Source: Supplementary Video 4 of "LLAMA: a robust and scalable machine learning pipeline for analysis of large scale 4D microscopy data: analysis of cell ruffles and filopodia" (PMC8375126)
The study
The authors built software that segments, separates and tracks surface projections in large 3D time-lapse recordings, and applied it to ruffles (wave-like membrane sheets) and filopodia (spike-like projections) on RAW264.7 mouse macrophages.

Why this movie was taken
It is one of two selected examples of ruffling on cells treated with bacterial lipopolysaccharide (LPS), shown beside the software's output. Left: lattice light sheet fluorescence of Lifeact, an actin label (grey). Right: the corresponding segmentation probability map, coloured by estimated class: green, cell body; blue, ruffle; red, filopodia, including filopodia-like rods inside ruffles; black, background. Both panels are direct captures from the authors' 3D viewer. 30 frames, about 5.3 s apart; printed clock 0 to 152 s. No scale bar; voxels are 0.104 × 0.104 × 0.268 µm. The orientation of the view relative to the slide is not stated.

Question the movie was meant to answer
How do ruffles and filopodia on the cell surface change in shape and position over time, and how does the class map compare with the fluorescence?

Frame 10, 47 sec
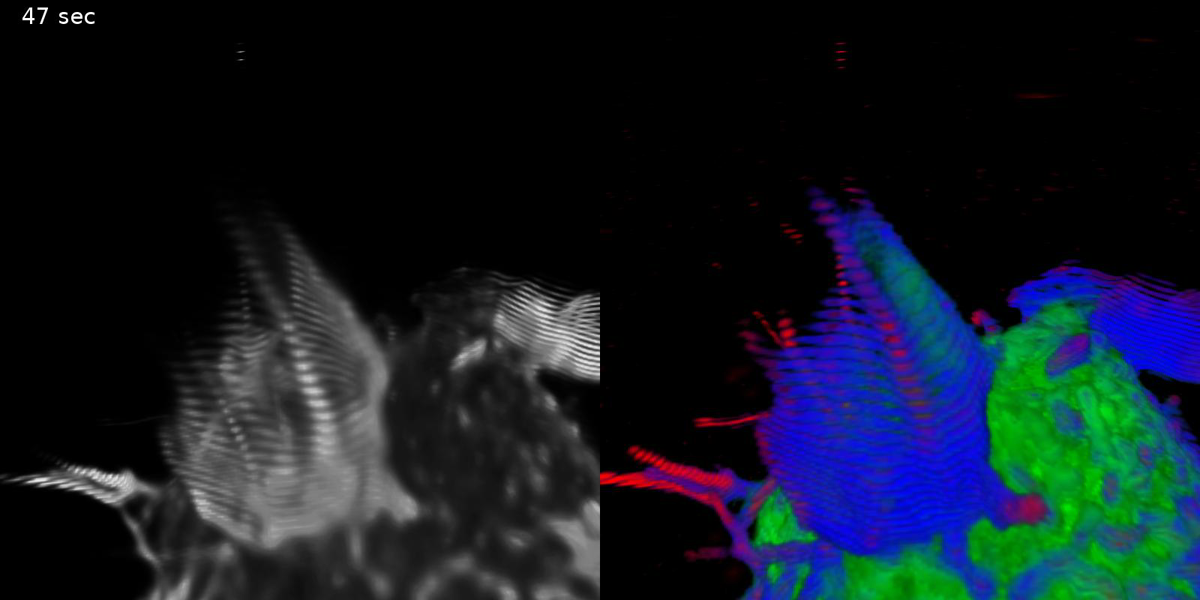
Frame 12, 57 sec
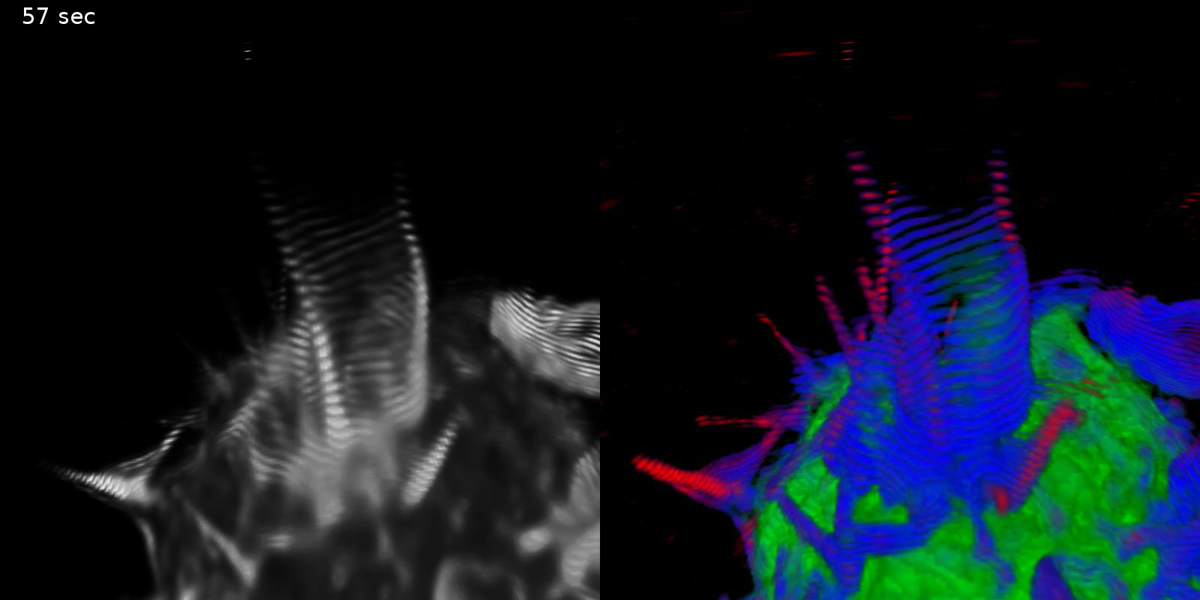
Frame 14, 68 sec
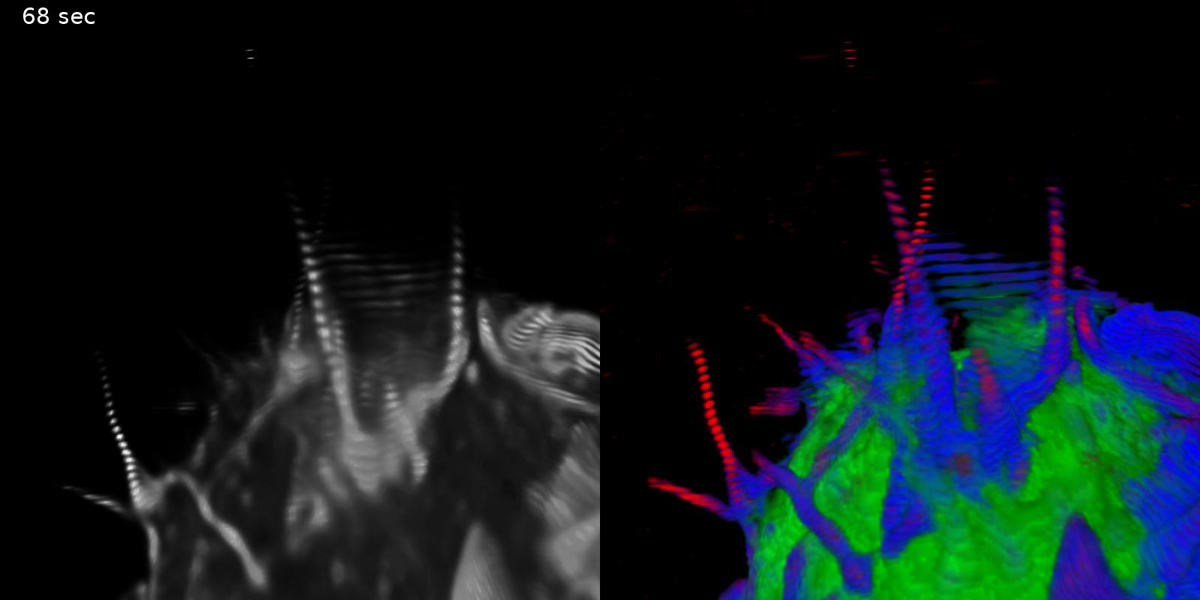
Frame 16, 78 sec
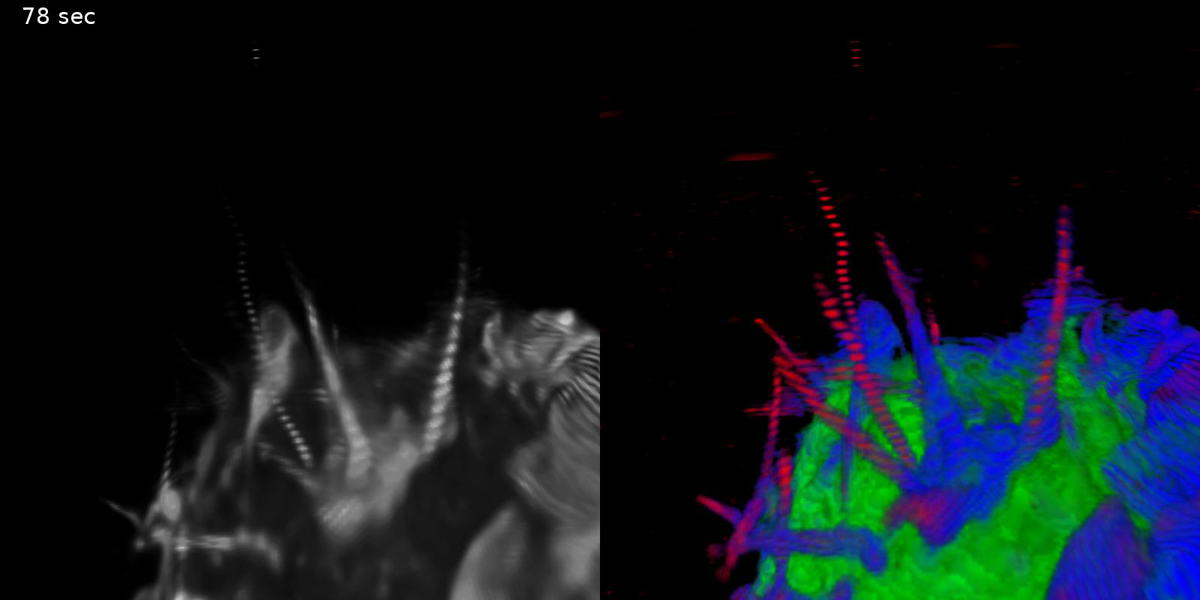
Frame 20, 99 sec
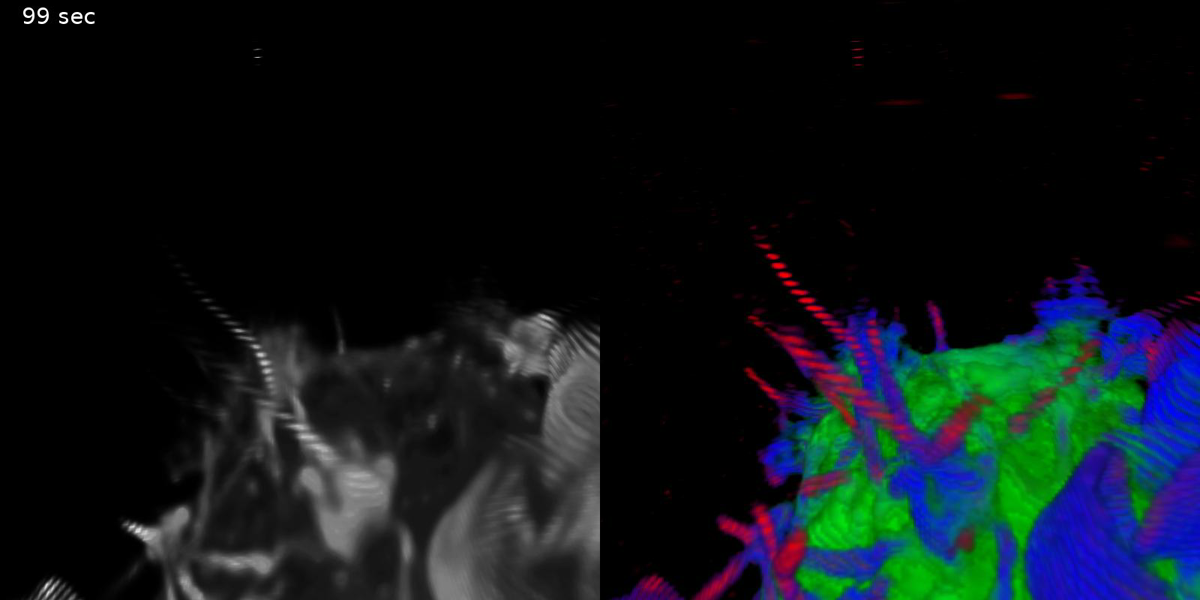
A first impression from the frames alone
Web edge sinks between persistent ribs, with a slit opening beside one rib. Seen: the sagging free edge of the web drops step by step between the ribs from 57 to 78 s, apparently faster in the last intervals. A slit appears beside one rib at 63-68 s. The ribs stay bright and become nearly free spikes. Inference: the sheet may retract or unzip from the bundles as its branched network fails, leaving filopodia as the remnant of a ruffle. Filopodia would then be a product of ruffle breakdown as well as a scaffold for it. Thinning below detection is an alternative.

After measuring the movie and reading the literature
Actin veil drops between two ruffle poles
In one ruffle on an immune cell, the thin actin sheet between two stiff spikes sinks out of sight within about 20 seconds and one of the two spikes outlasts it by about 20 seconds, which fits the known collapse stage of a "tent pole ruffle" and does not show a new way of making spikes.

What could not be tested comes first: there is no membrane marker, no branched-network marker and no 3D tracking, so neither unzipping nor network failure can be judged. Two checks that could be run went against the strong reading: only one of two ribs persists, and the slit is not a proven hole.

Macrophages treated with LPS raise actin sheets held between stiff, filopodium-like tent poles. The first reader saw such a sheet sink between two poles at 57-78 s and proposed that filopodia are what remains when a ruffle breaks down.

The sinking is real in this one event. The edge between the poles moves down about 12, 23, 14, 32 and 46 pixels in successive 5.3 s intervals from frame 11 to 16. Two further thresholds agree; the highest shows no drop at 13-14. A fixed mark does not descend. The late speed-up rests on two intervals, and the last edge lies at the cell horizon.

The ribs are less persistent than described. The right tip sinks too: the tip-to-edge gap is 46-50 pixels in frames 12-14 and widens to 60 and then 87, so much of the early fall is shared lowering or tilting. The right pole then stands alone for about four frames, leans left and is a short remnant by 99-105 s. Its exact height is uncertain, because raw and class-map tips differ. The left pole is a low ridge by frame 17; the tall spike on that side appears to be a neighbour already present at frames 13-15 (inferred).

The slit is clear mainly in the class map. Lifeact is 15-17 against 23-33 in the web at frame 14, and shows no contrast at frame 15.

By eye, one of three other ruffle movies shows a comparable course: in Video 7 a scalloped veil is lost between poles that cross and leave spikes. Videos 5 and 6 fold or close.

The best explanation, about 75% likely, is the known collapse stage of tent pole ruffling. The source paper reports pole twisting during or after collapse of the connecting ruffle in nine of ten sampled cases, without edge kinetics or the fate of each pole in its text or five figures. A review puts crossing before collapse; here the poles are still apart. In growth cones, fewer lamellipodia "leaving filopodia behind" has been suggested. The original 2018 paper could not be read. What is left as new is a description of one event. A membrane dye with the actin label, measured in 3D along each pole, would separate membrane withdrawal from actin loss and tilt.

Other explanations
These overlap, so the probabilities do not sum to one.
1. Membrane veil still present, Lifeact below detection. For: slit keeps 15-17 grey levels where the class map is nearly black; upper web faint at 14-20. Against: a defined edge moves down instead of the web dimming; the mean in the 40 px below the edge is 13.5 to 19.3 in frames 12-15, not falling. About 0.3 as contributor, 0.1 as whole.
2. Geometry: the veil tilts or folds out of view and poles rotate. For: right tip sinks with the edge in frames 12-14; the assembly shifts sideways; the right tip is higher again at frame 17. Against: the tip-to-edge gap grows from about 46 to 87 px over frames 14-16. About 0.6 as contributor, 0.1 as whole.
3. Failure of an Arp2/3 network with unzipping from fascin bundles (first reader). For: compatible with the order of loss on the right. Against: no marker, slit one-sided and not a proven gap, left pole goes down too. About 0.12.
4. Spikes unrelated to the veil. For: the tall left spike is probably a pre-existing neighbour. Against: the right pole forms the web border in frames 11-15 and is followed into frames 16-19. About 0.1 overall.

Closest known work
Nearest opened paper: PMC8375126 (source). Same system; collapse of the ruffle between poles that twist during or after it. Left as new: only the frame-by-frame edge course, the one-sided low-actin strip and the unequal fate of the two poles, in one event.
PMC11507850 (review, opened): poles extend, a veil forms, poles cross and twist, veil collapses. Same stage; differs in putting crossing first.
PMC8355319 (opened): lattice light sheet with membrane marker; most macropinosomes form by ruffle collision, and with PI3K inhibited unsealed ruffles fall back. No pole/web order of loss found in the passages read.
PMC8042924 (opened): ruffles collapse and fold when Rac1 activation stops; those ruffles lack tent poles.
PMC4713067 (opened): growth cones; suggests Rac1 inhibition reduces lamellipodia, "leaving filopodia behind". Same idea, different cell, uses an inhibitor.
Condon 2018, the original tent pole paper: the id tried was not in the open collection; not read, so precedence there is unchecked.

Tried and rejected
Vertical drift, repeated frames and saturation as causes: rejected. A single lucky threshold: rejected by four thresholds, although the highest shows no drop at 13-14. The slit as a clean hole: unproven, because raw Lifeact shows weaker or no contrast. Both ribs persisting: rejected for the left. Conversion to microns: abandoned because stripe pitch varied between structures (11-14 px) and the view angle is unknown. Raw Lifeact tip rows for the right rib at frames 16-18 (threshold 10: 246, 213, 222) put the tip lower than the class map does (201, 184, 190), and at frame 19 the two disagree widely (296 against 213), so the exact height of the freed pole is uncertain.

